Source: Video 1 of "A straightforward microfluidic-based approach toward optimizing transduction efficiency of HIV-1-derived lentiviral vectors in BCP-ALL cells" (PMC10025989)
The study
The authors compare lentiviral transduction of human leukaemic B-cell precursors (NALM-6 line) in a PDMS-on-glass microfluidic chip and in 96-well plates, measuring cell recovery, survival and EGFP expression.

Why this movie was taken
The caption says only "Image, video 1" and the text does not describe it; from the frames and methods it most likely shows the loading step, in which cell suspension is gently pumped into a channel at 0.5 µL/min. Each channel has a floor area of 0.32 cm², is about 70 µm high (50 µm in the abstract) and holds about 2 µL. It is a single transmitted-light view in a round field, with no visible fluorescent marker; the tints are not reporters. The two long, roughly horizontal lines are probably the channel walls; the dark round object at left is not identified. Whether virus is present is not stated. No clock or scale bar; frame interval and playback speed are not given.
Question the movie was meant to answer (inferred): what happens to the liquid and the cells inside the channel during loading?

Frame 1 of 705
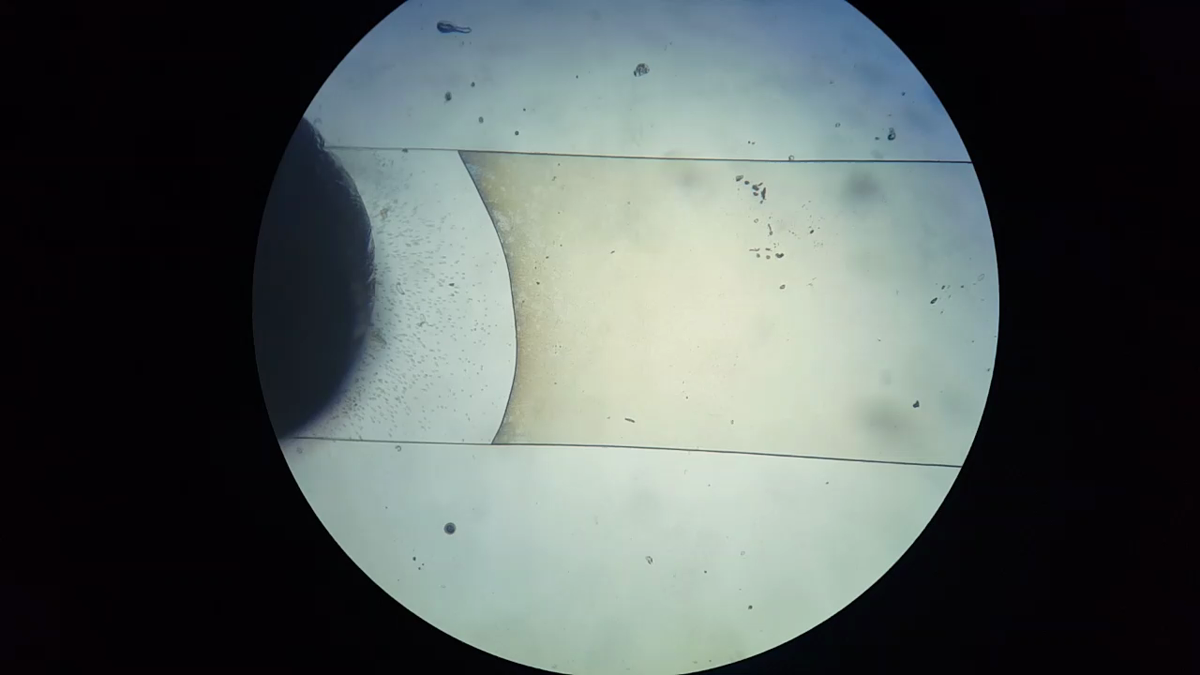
NALM-6 cells are leukaemic B-cell precursors that grow in suspension, typically as spheres about 10 µm across, so a channel 50-70 µm high holds only a few cell diameters of liquid. The cells do not crawl into place: pumped medium carries them, then gravity settles them. In lentiviral transduction generally, virions reach cells largely by diffusion, bind and enter, reverse-transcribe their RNA and integrate the DNA; EGFP follows over many hours to days. A shallow chamber should shorten the path from virus to cell. This movie probably probes only the preceding step, delivery of intact cells into the channel, and cannot report infection or viability.

Loading appears to have just begun. Numerous small particles, most likely cells, lie between the dark round structure, probably the access port, and a sharp curved meniscus spanning the channel. Beyond it, the channel is probably still air-filled: the particle field stops at the boundary, and the fine mottling just ahead resembles condensation on a dry surface. The front bulges away from the port, as expected if liquid is pushed over poorly wetting PDMS. The clumps farther along may be residue from earlier use or dust, rather than arriving cells. One frame cannot establish flow direction.

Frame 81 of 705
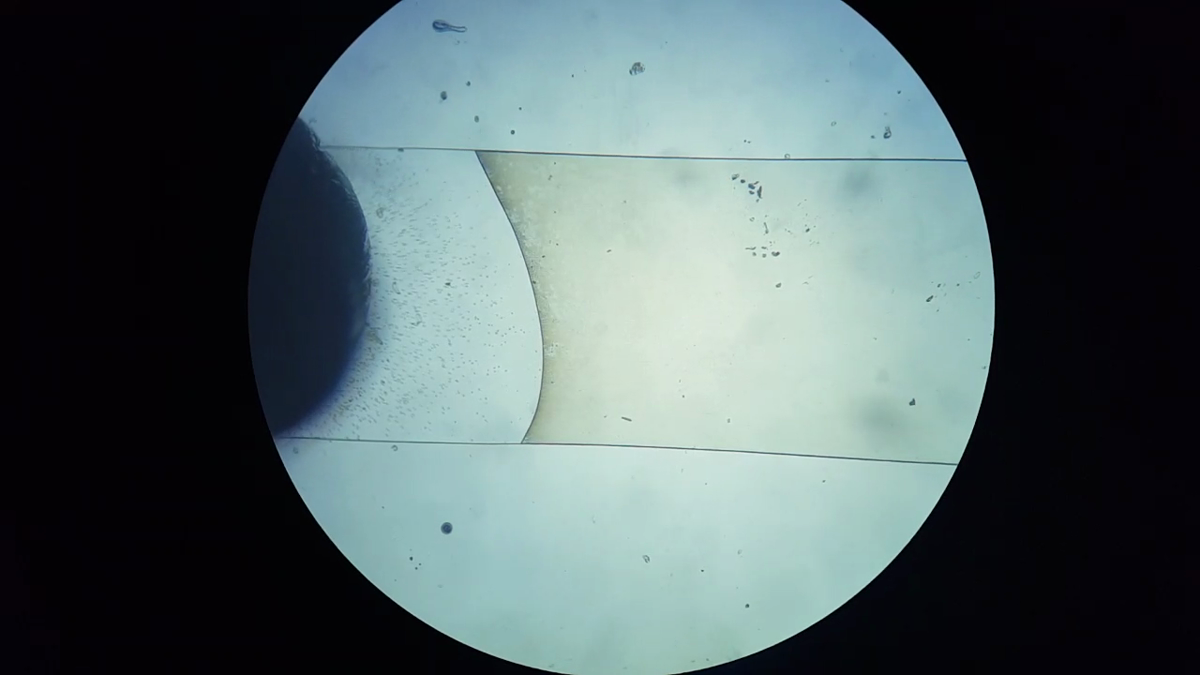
The pumped suspension is now filling the dry channel, carrying the probable NALM-6 cells passively away from the port. The meniscus advances at a fairly steady pace by about a tenth of the channel width, which establishes the flow direction left open earlier. Its edge moves about one and a half times as far along the lower wall as along the upper, probably because wetting or surface roughness pins the contact line unevenly; the cells do not drive it.

The clumps ahead keep their arrangement, which supports residue or dust rather than arriving cells. Behind the front, cells spread into the newly wetted space but remain densest near the port, where a typical cell moves at only about half the pace of the meniscus. The leading liquid stays sparse. Either the first liquid in carried few cells, or cells have sunk into the slow flow near the floor: a 10 µm cell typically settles through such a shallow layer within tens of seconds. Delivery is therefore uneven so far, which, if it persisted, would make virus-to-cell ratios vary along the channel.

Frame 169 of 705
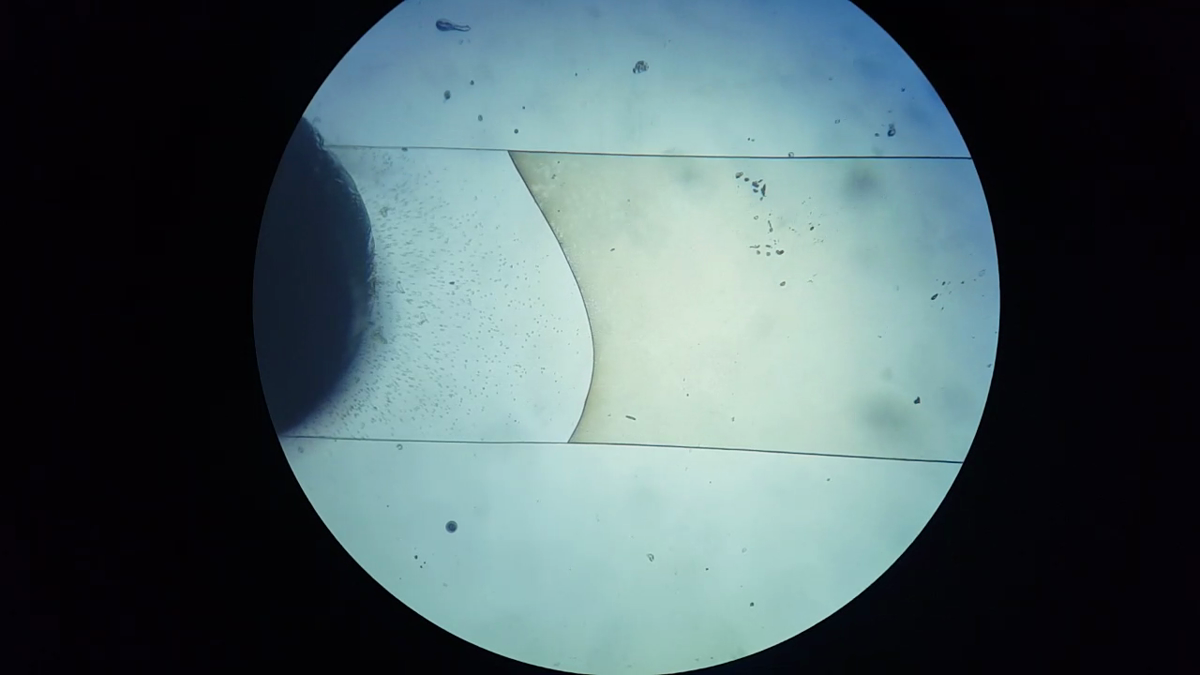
The suspension keeps filling the channel, now about half as fast again as before, and the probable NALM-6 cells spread into the new space as passive cargo. The centre and lower edge of the meniscus advance by roughly 15% of the channel width, while the upper edge covers only about two-thirds of that. The front therefore tilts further, which supports stronger pinning at the upper wall and means cells there will receive medium later. In syringe-pumped PDMS chips generally, compliance can delay steady flow (PMC10673418), so the rising pace may be pressure still building up, though this is a guess.

Near the port, many cells look like short streaks fanning outward, whereas farther downstream they look like dots. NALM-6 cells are normally round, and motion blur cannot explain the streaks: each is more than ten times longer than a typical cell there travels per frame. Light scattered from the port edge probably distorts their images. These cells move at only about half the pace of the meniscus.

Cells extend farther along the channel, but the liquid behind the meniscus remains sparse. Cells carried at mid-depth should outpace the average flow and catch the front, so the persistent gap fits slow transport near the floor, though a cell-poor first volume remains possible.

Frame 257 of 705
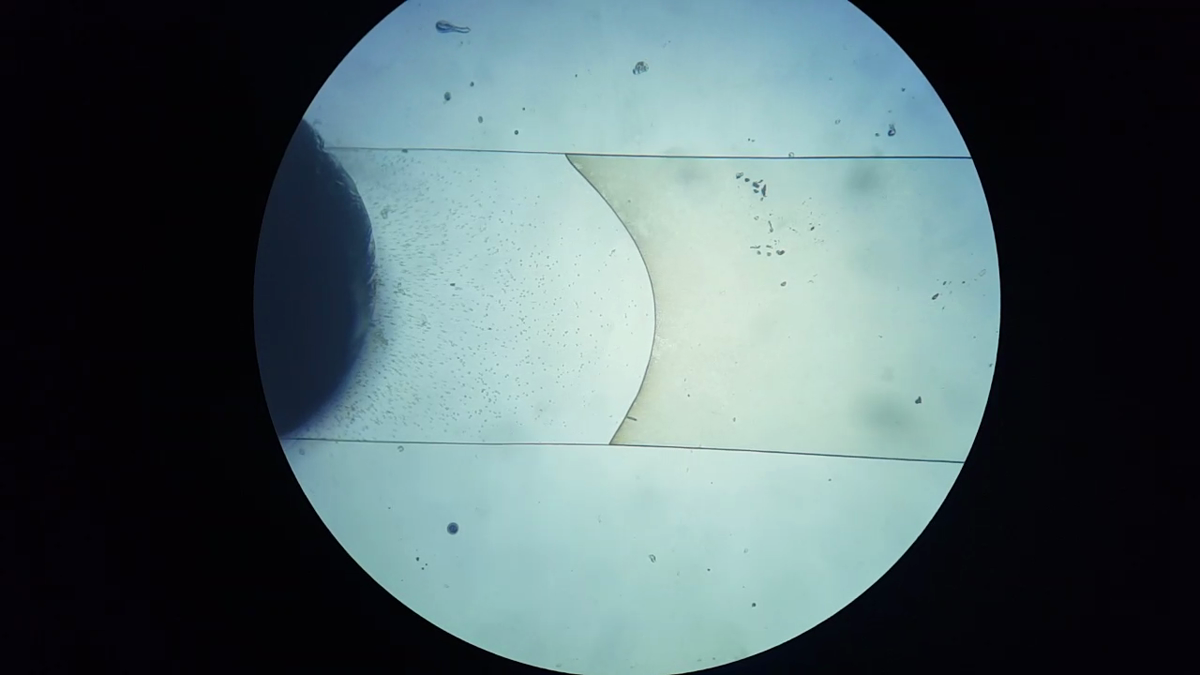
The suspension keeps filling the channel, now clearly faster: the centre of the front advances by about a quarter of the channel width, some two-thirds faster than in the previous interval. The lagging upper edge speeds up sharply while the lower edge slows slightly, so the meniscus becomes more symmetric. This corrects the earlier idea that the upper wall is consistently stickier; pinning is probably local, with the contact line holding at one patch and then releasing. The lower edge slows as the front reaches a small rod-shaped particle, a possible but unproven pinning point.

Fine mottling reappears just ahead of the advancing front and clears behind it, supporting vapour condensing on dry surface. A speck in the front's path stays put after being overrun, so it is stuck to a surface or lies outside the liquid.

The probable NALM-6 cells spread farther downstream, but the sparse leading zone widens to more than a quarter of the channel width. Cells at one place move at very different speeds, the fastest tenth near the port going about six times as fast as the slowest. That fits cells riding at different heights in a shallow flow, so cell delivery continues to trail liquid delivery.

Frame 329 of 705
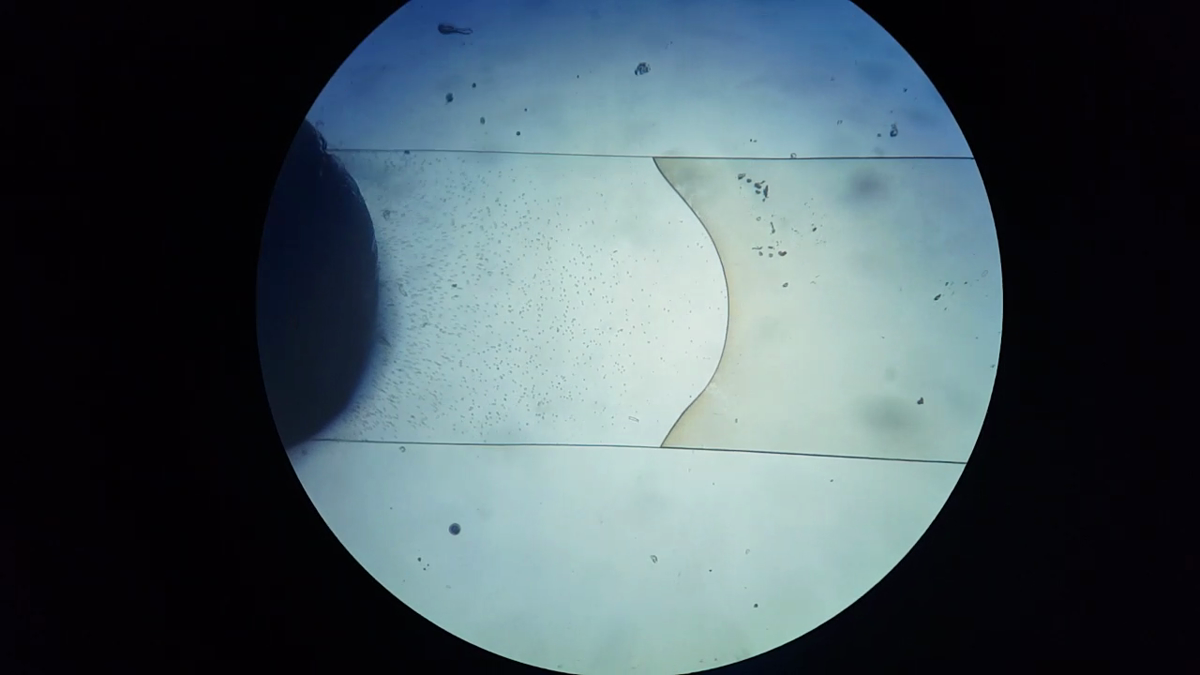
The suspension now fills the channel faster than the probable NALM-6 cells travel along it. The meniscus centre advances by about a quarter of the channel width, again speeding up, while the edge of the denser cell field moves only about three-quarters as far. The sparse leading zone therefore widens to more than a third of the channel width. A cell-poor first volume alone would probably not do this, so slow transport near the floor gains support. A typical cell behind the front moves at about 70% of its pace, and one near the port at only a little over half, so cells have not reached the speed of the liquid they ride in. A few fast cells outpace the front, as expected at mid-depth.

The upper edge of the front advances steadily and almost catches up with the lower edge. The lower edge starts slowly, then quickens after passing the rod-shaped particle, consistent with temporary pinning there. The rod stays in place once submerged, so it is probably stuck to a surface, but it turns from dark to a faint outline: wetted residue here loses contrast.

The clumps ahead remain unwetted and unmoved. Medium will probably reach them soon, but few cells appear to accompany its leading edge.

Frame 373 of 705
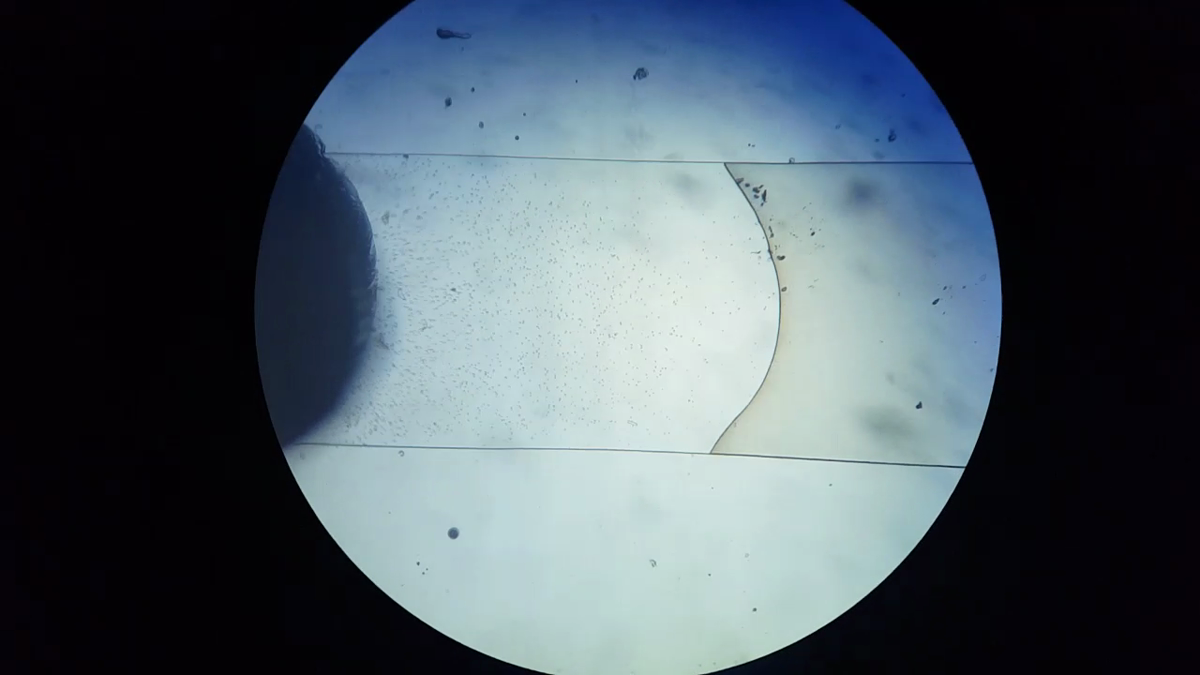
The suspension keeps filling the channel while the probable NALM-6 cells still trail its front. The meniscus centre moves steadily, by just under a fifth of the channel width, but its upper edge accelerates, covers about a quarter and overtakes the lower edge. The old lag has reversed, which supports local pinning and release rather than one consistently stickier wall. Condensate or residue could also help medium spread there, but this is a guess.

The meniscus has now reached the clumps and passed over some of them. They neither halt it nor shift, although a moving meniscus can pull loosely attached particles from a surface. They are therefore probably firmly stuck residue, or debris outside the liquid, and not suspended cells.

The denser cell field has crept downstream, with only scattered cells nearer the front. The gap has not clearly closed, so newly wetted floor still receives medium before most cells arrive.

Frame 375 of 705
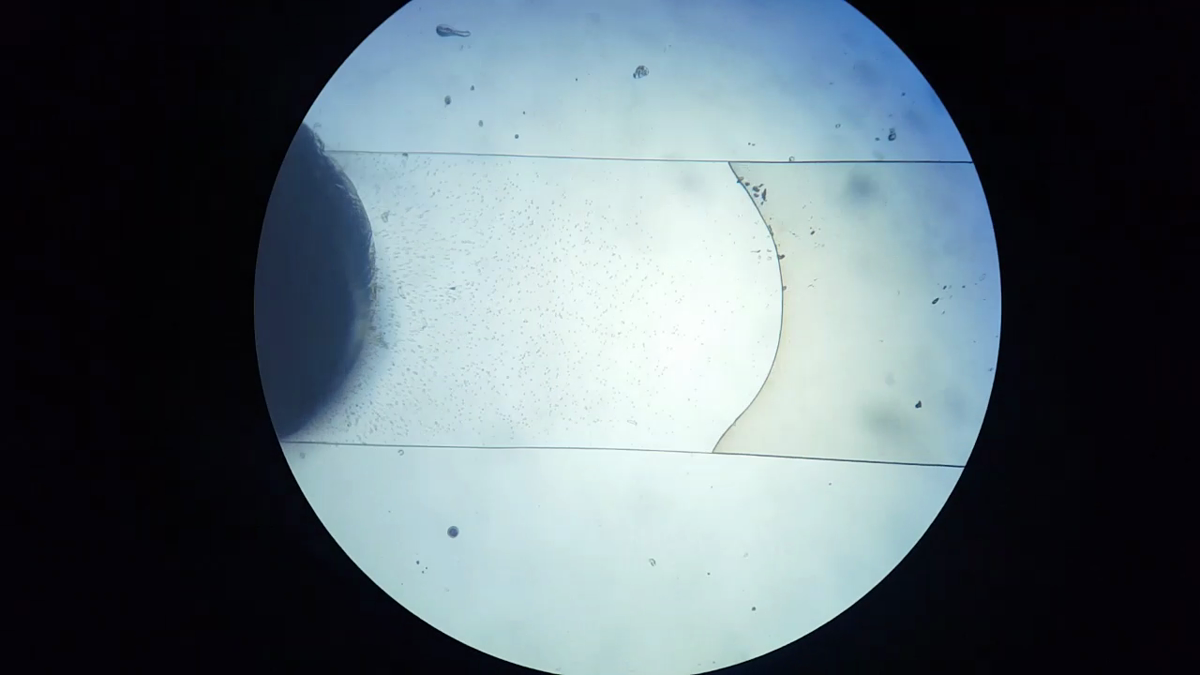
The suspension is still filling the channel, and over only two frames little else changes. Measured against the stuck specks, which do not move, the meniscus advances about one percent of the channel width, in line with its recent pace. It now touches two specks that lay just ahead of it, and neither one shifts or visibly dents the front, which agrees with firmly attached residue.

The probable NALM-6 cells keep their distribution, dense near the port and sparse behind the front, so cell delivery still trails the liquid. Mid-channel cells drift downstream by roughly 1% of the channel width and look fainter, but they keep the same rounded outline. The light brightens sharply between these frames, so the fading is not evidence that cells have left, sunk or changed.

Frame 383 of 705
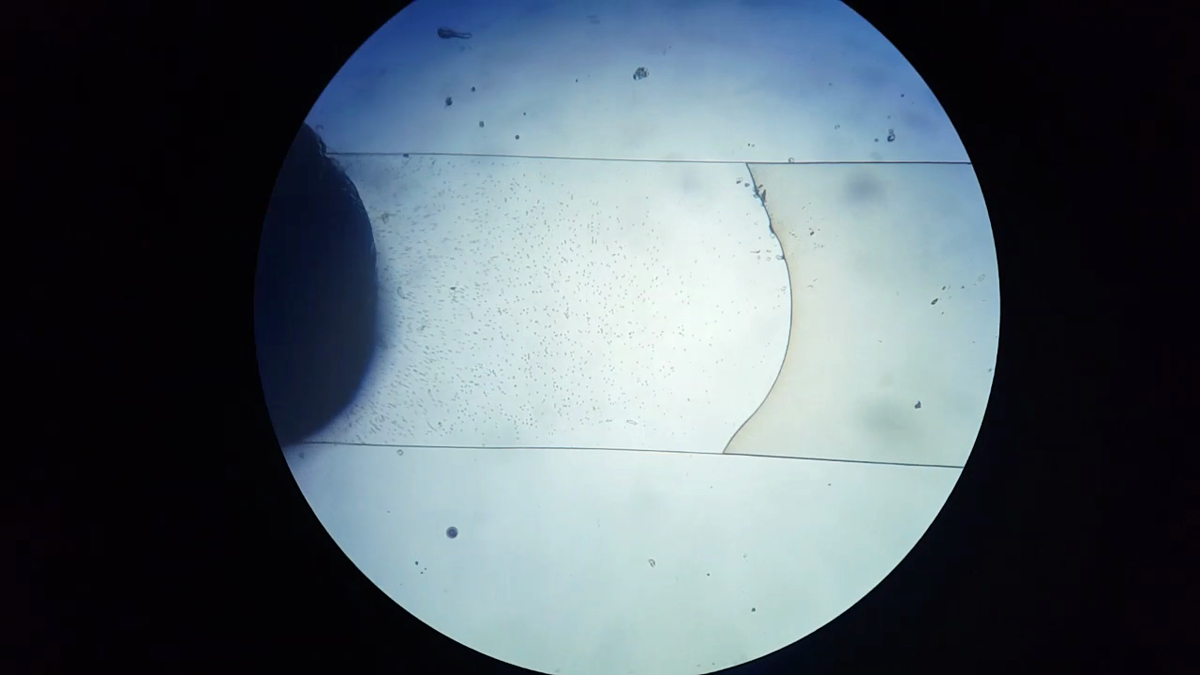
The suspension keeps filling the channel at its recent pace, but residue on the surface now shapes how the liquid spreads. The centre of the meniscus advances by about 3% of the channel width and the lower edge by about 4%, while the upper edge covers about 6%. Between the upper edge and the centre, the front barely moves where it touches the clumps, leaving a straighter, slightly kinked stretch. This corrects the earlier view that the clumps do not hold the front: some probably pin the contact line briefly while liquid advances around them. The clumps stay put, and a speck nearer the centre is simply overrun.

The probable NALM-6 cells remain sparse behind the front, with no narrowing of the gap, which is now about half a channel width. Near the port, a typical cell moves at about two-thirds of the pace of the meniscus, so most cells are still losing ground to the liquid. Their stronger mid-channel contrast follows the changing illumination and does not show that more cells have arrived.

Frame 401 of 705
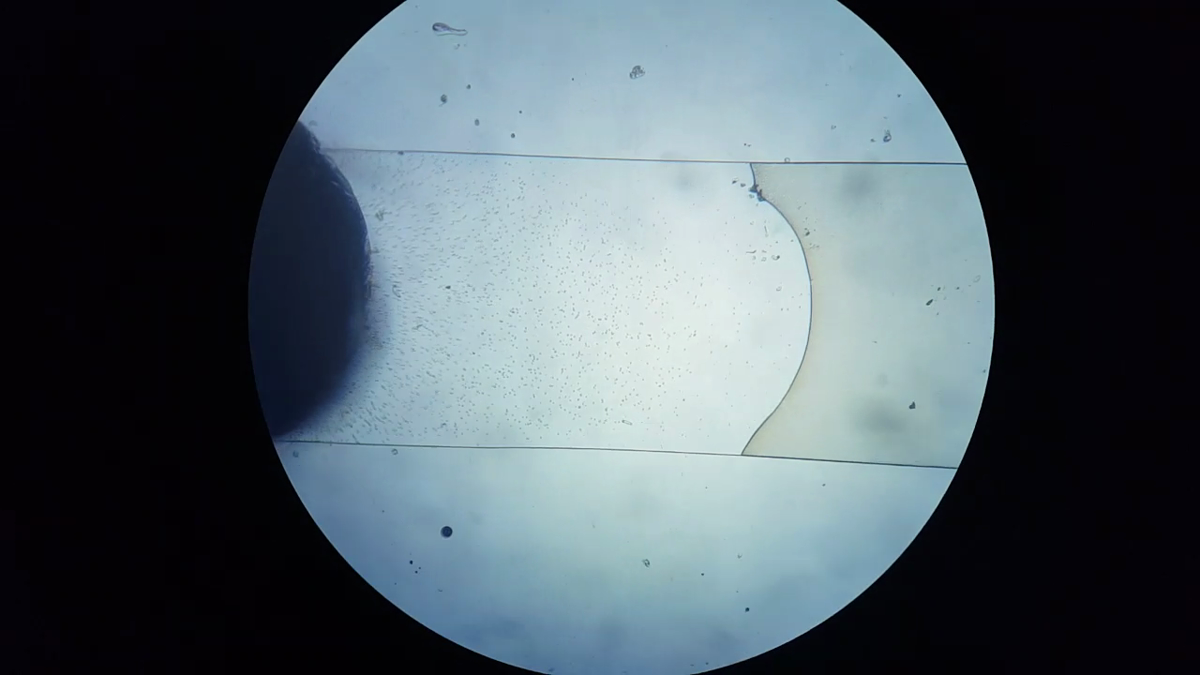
The pumped suspension keeps filling the channel, but one clump of residue near the upper wall now holds the meniscus firmly. Measured against the stuck specks, the front has not moved at that clump and bends there into a sharp kink. The centre of the meniscus advances by about 9% of the channel width and the lower edge by about 8%, while the upper edge manages only about 3%. Early in the interval, the front comes free of the lower clumps, and its straightened stretch rounds out again. Medium is probably diverted around the pinned patch, which would explain why the centre now moves slightly faster.

The probable NALM-6 cells keep moving out from the port and still thin out behind the front. The edge of the denser field advances about as far as the meniscus centre, so the sparse zone stays close to half a channel width. Brownish material at the port rim appears as the light changes, so it does not show that cells are piling up there.

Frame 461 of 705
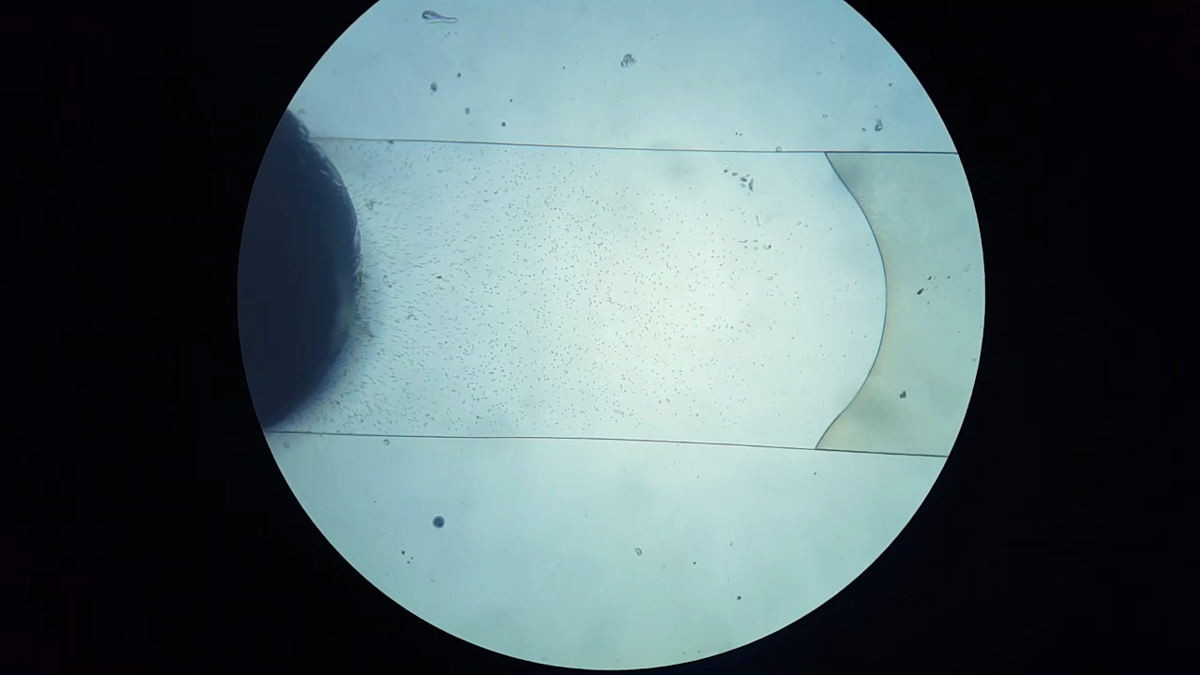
The meniscus has come free of the clump that held it, and the pumped suspension again fills the channel as one fairly even front. The kink is gone early in the interval; the centre and both edges then each gain nearly 30% of the channel width, measured against stuck specks, at close to the recent pace. Pinning therefore only reshaped the front briefly. The larger clumps stay in place after release, so they are attached or outside the liquid. A scatter of finer dry residue just beyond them largely disappears as the front passes, leaving one faint outline, so wetting probably dissolves it or hides it.

The probable NALM-6 cells have spread farther downstream, with scattered ones now well past the clumps. The edge of the denser field advances almost as far as the liquid, so the sparse zone neither closes nor clearly widens. Yet a typical mid-channel cell moves at only about 70% of the pace of the front, while the fastest tenth exceed it by about a quarter. The leading cells are therefore probably the fast ones, riding high in the flow, and slower ones string out behind them. Cells near the port move outward too, so inflow continues.

